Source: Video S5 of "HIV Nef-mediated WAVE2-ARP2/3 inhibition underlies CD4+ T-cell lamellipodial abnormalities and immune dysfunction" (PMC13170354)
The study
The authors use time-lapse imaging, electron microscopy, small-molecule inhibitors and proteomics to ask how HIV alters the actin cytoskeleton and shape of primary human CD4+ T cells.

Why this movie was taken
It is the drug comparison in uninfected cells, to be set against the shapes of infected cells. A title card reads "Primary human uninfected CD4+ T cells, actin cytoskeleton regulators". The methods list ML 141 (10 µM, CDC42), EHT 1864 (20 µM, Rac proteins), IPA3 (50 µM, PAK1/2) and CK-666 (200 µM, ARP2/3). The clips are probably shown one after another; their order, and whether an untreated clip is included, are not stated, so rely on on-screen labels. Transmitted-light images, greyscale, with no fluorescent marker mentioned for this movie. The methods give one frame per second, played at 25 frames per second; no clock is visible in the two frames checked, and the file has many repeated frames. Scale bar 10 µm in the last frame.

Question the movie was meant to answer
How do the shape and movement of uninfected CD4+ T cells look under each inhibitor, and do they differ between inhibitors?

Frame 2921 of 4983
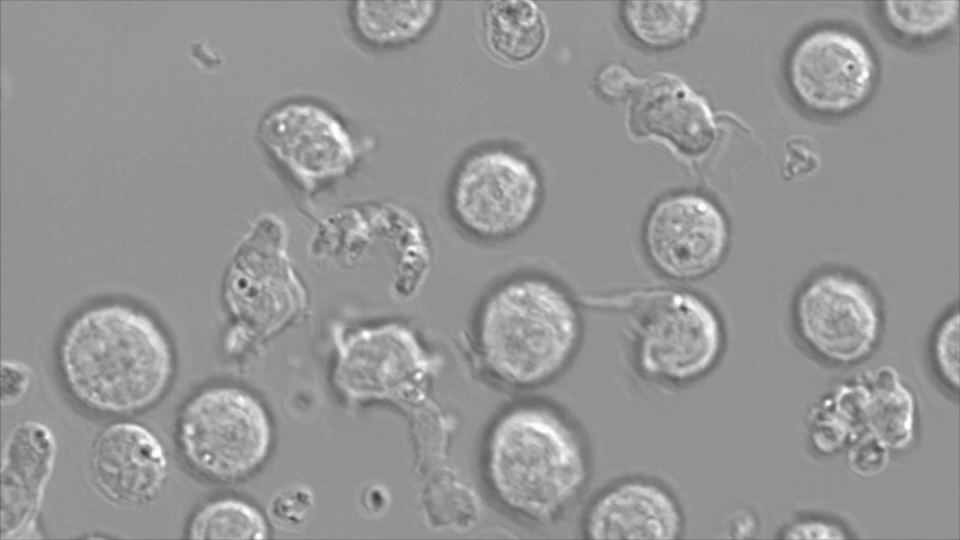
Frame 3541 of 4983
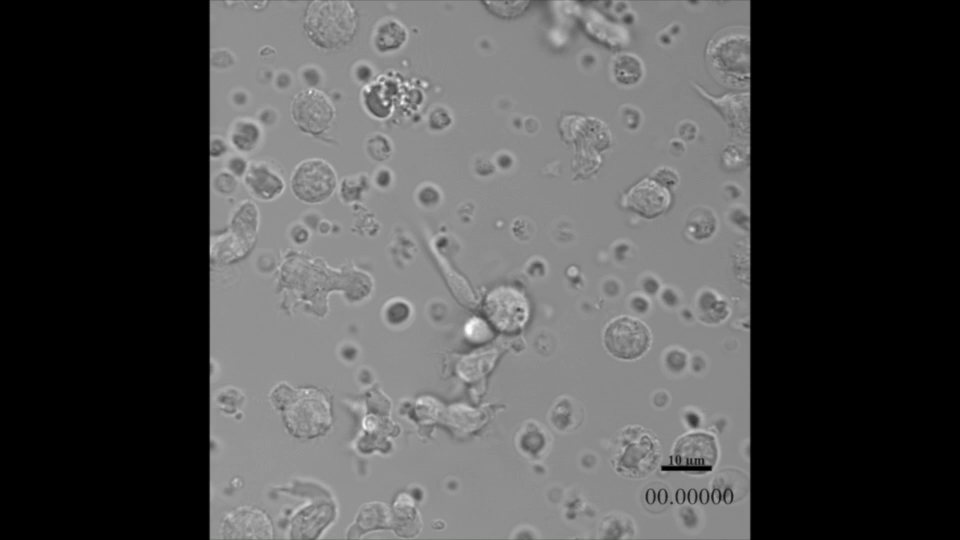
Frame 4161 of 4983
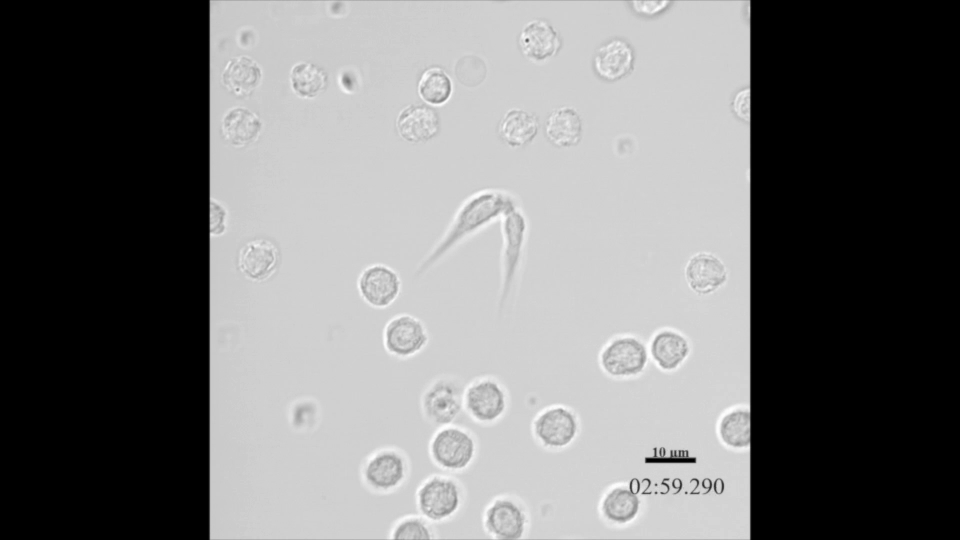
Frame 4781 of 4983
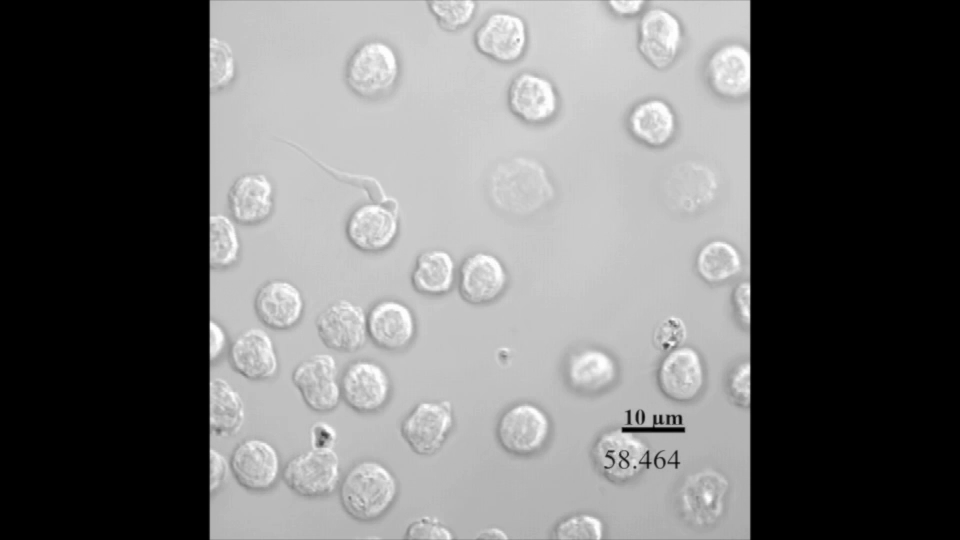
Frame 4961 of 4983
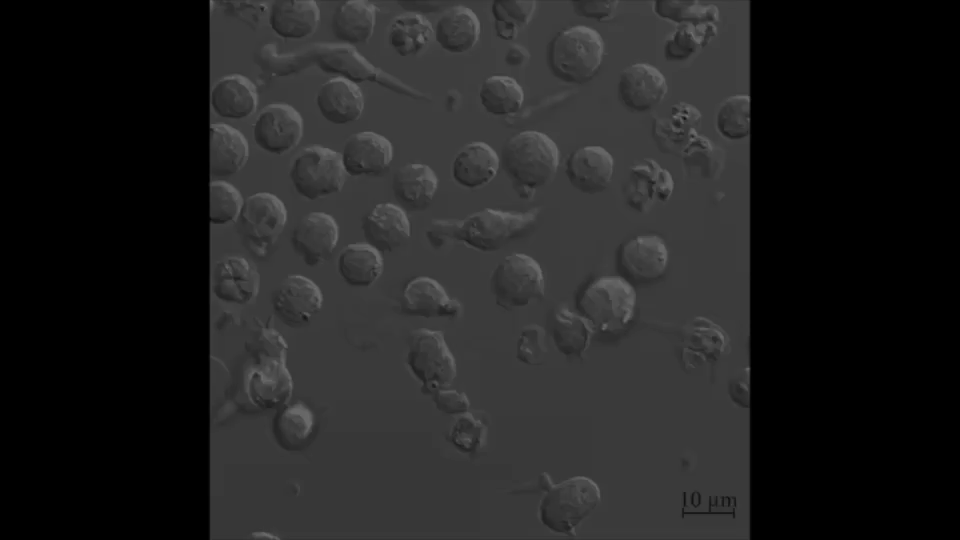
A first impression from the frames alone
Double-horned figures: two tapering bodies joined at blunt ends, with horns pointing outward. Seen: two tapering bodies meet at a thin joint, each with its own swelling and, in the earlier field, its own dense oval that is probably a nucleus. The same geometry recurs, with horns pointing away from the joint. Inference: these could be sister cells that have not separated, or cells adhering front to front. If sisters, horns may form opposite the division site, where the centrosomes could lie (the movie's annotated micrograph places the centrosome in the tapering rear). This would also inflate apparent horn length.

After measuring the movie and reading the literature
Double-horned T cell shuttles its body between horns
Two figures that looked like pairs of T cells joined head to head are each better read as one drug-treated cell with opposite horns, whose dense nucleus-like body squeezes through a bend into the other horn, and in one of the two comes back within about four minutes.

What cannot be tested comes first: these are unlabelled images, so the number of nuclei and cells in each figure is inferred, and there is no untreated clip in this movie to show that the drug matters.

Uninfected human CD4+ T cells given the Arp2/3 inhibitor CK-666 often make one long pointed 'rhino' horn. The first reader noticed two figures with horns at both ends of a kink and read them as two cells, perhaps sisters, joined at blunt fronts. The shapes are real. A clip of single-horned cells lies between them, and the suggested third example near 3688 is a different arrangement.

Still frames mislead about the two bodies. When each figure is straightened along its axis and aligned on the kink, one dense, dark-rimmed body lies mostly in one arm, then spans the kink, then lies mostly in the other. This crossing is seen in 2 of 2 figures, and a full return in 1 of 2, within about four minutes. The 'two bodies' look like the dumbbell stage of the passage.

Measured with hand-read tips, the upper-arm share goes from 0.12 to 1.00 to 0.66, and the left-arm share from 0.00 to 1.00 to 0.14; the arms trade area (rho -0.96 and -0.94) while the total varies by 9-12%. The values of 1.00 are too high: the total dips in those frames, and counting faint lobes gives peaks of 0.85 and 0.90 by volume.

Several results weaken the case. Widths in fixed windows, which need no tip readings, swap strongly in the second figure (-0.85 to -0.93) but weakly in the first (-0.39 to -0.68, mostly not significant). A texture measure missed the return altogether. Against round neighbours, the second figure is 0.8-1.3 cells in volume but the first is 1.4-1.8, so size does not settle the first.

The likely account is one cell with two standing horns and a body passing between them, about 70%. An open bridge between sisters, or a binucleate cell, remains the main rival. In infected cells the paper's dyes place the horn in front of the nucleus; if that holds here the cell has two fronts, which is inference. The second figure also begins with a third arm that disappears.

HIV rhino cells in Video S3 show related shapes but no full shuttle; the other movies were sampled too sparsely or not examined. The paper's Fig 2A, which shows this experiment, and the passages found do not describe it. Directional oscillation is known in dendritic cells without microtubules. A nuclear and membrane dye would decide it.

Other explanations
(1) Sister cells with an open bridge, or one binucleate cell after failed division, 18%. For: dumbbell stages; a lobe persists in the emptier arm; first figure larger than one neighbour; contents could flow through a bridge. Against: most of the dense body leaves one arm in both figures; no midbody seen in unlabelled images. (2) Two separate cells adhering front to front, 8%. For: two ovals with bright gap at 3898-3907 and 4150-4168. Against: continuous rim across the kink at other times; each arm in turn thins while the total is nearly kept. (3) Focus, tilt or rotation changing apparent arm size, 4%. For: real focus and contrast shifts; texture measure disagreed on the return. Against: outlines cross the kink stepwise; fixed-window widths swap strongly in the second figure. The first reader's centrosome idea also conflicts with the paper's statement that the horn is a leading extension, not the uropod.

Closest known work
Nearest opened: PMC7265309 (read by keyword): dendritic cells with competing protrusions; after nocodazole they show directional oscillations in straight channels and lose coherence in complex spaces. Same: several fronts in one amoeboid cell, reversals. What is left as new: in T cells on an open surface under CK-666, both horns stand while the body passes between them. PMC13170354 (source, opened by keyword): same cells and horns, no mention found of two horns or shuttling. PMC7028084 (opened by keyword): Arp3-depleted T cells bleb at the front; passages read report no two-horned shape. PMC4796365 (abstract only): dendritic cells need perinuclear Arp2/3 to pass the nucleus through constrictions; here there is no external wall. PMC7407199 (abstract only): WAVE-complex loss gives elongated fibroblasts. Searches for furrow shape oscillations and lymphocyte constriction rings returned no direct match.

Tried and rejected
Threshold segmentation merged neighbours and lost horn tips. The texture measure was set aside as focus-sensitive, but its failure to show the return is kept as a contrary result. Fixed-window widths support the swap strongly in the second figure and weakly in the first. The 3688 event was rejected as another example. My first volume statement (1.1-1.6 cells) was wrong; per figure it is 1.4-1.8 and 0.8-1.3. No full shuttle was established in the HIV rhino clips.

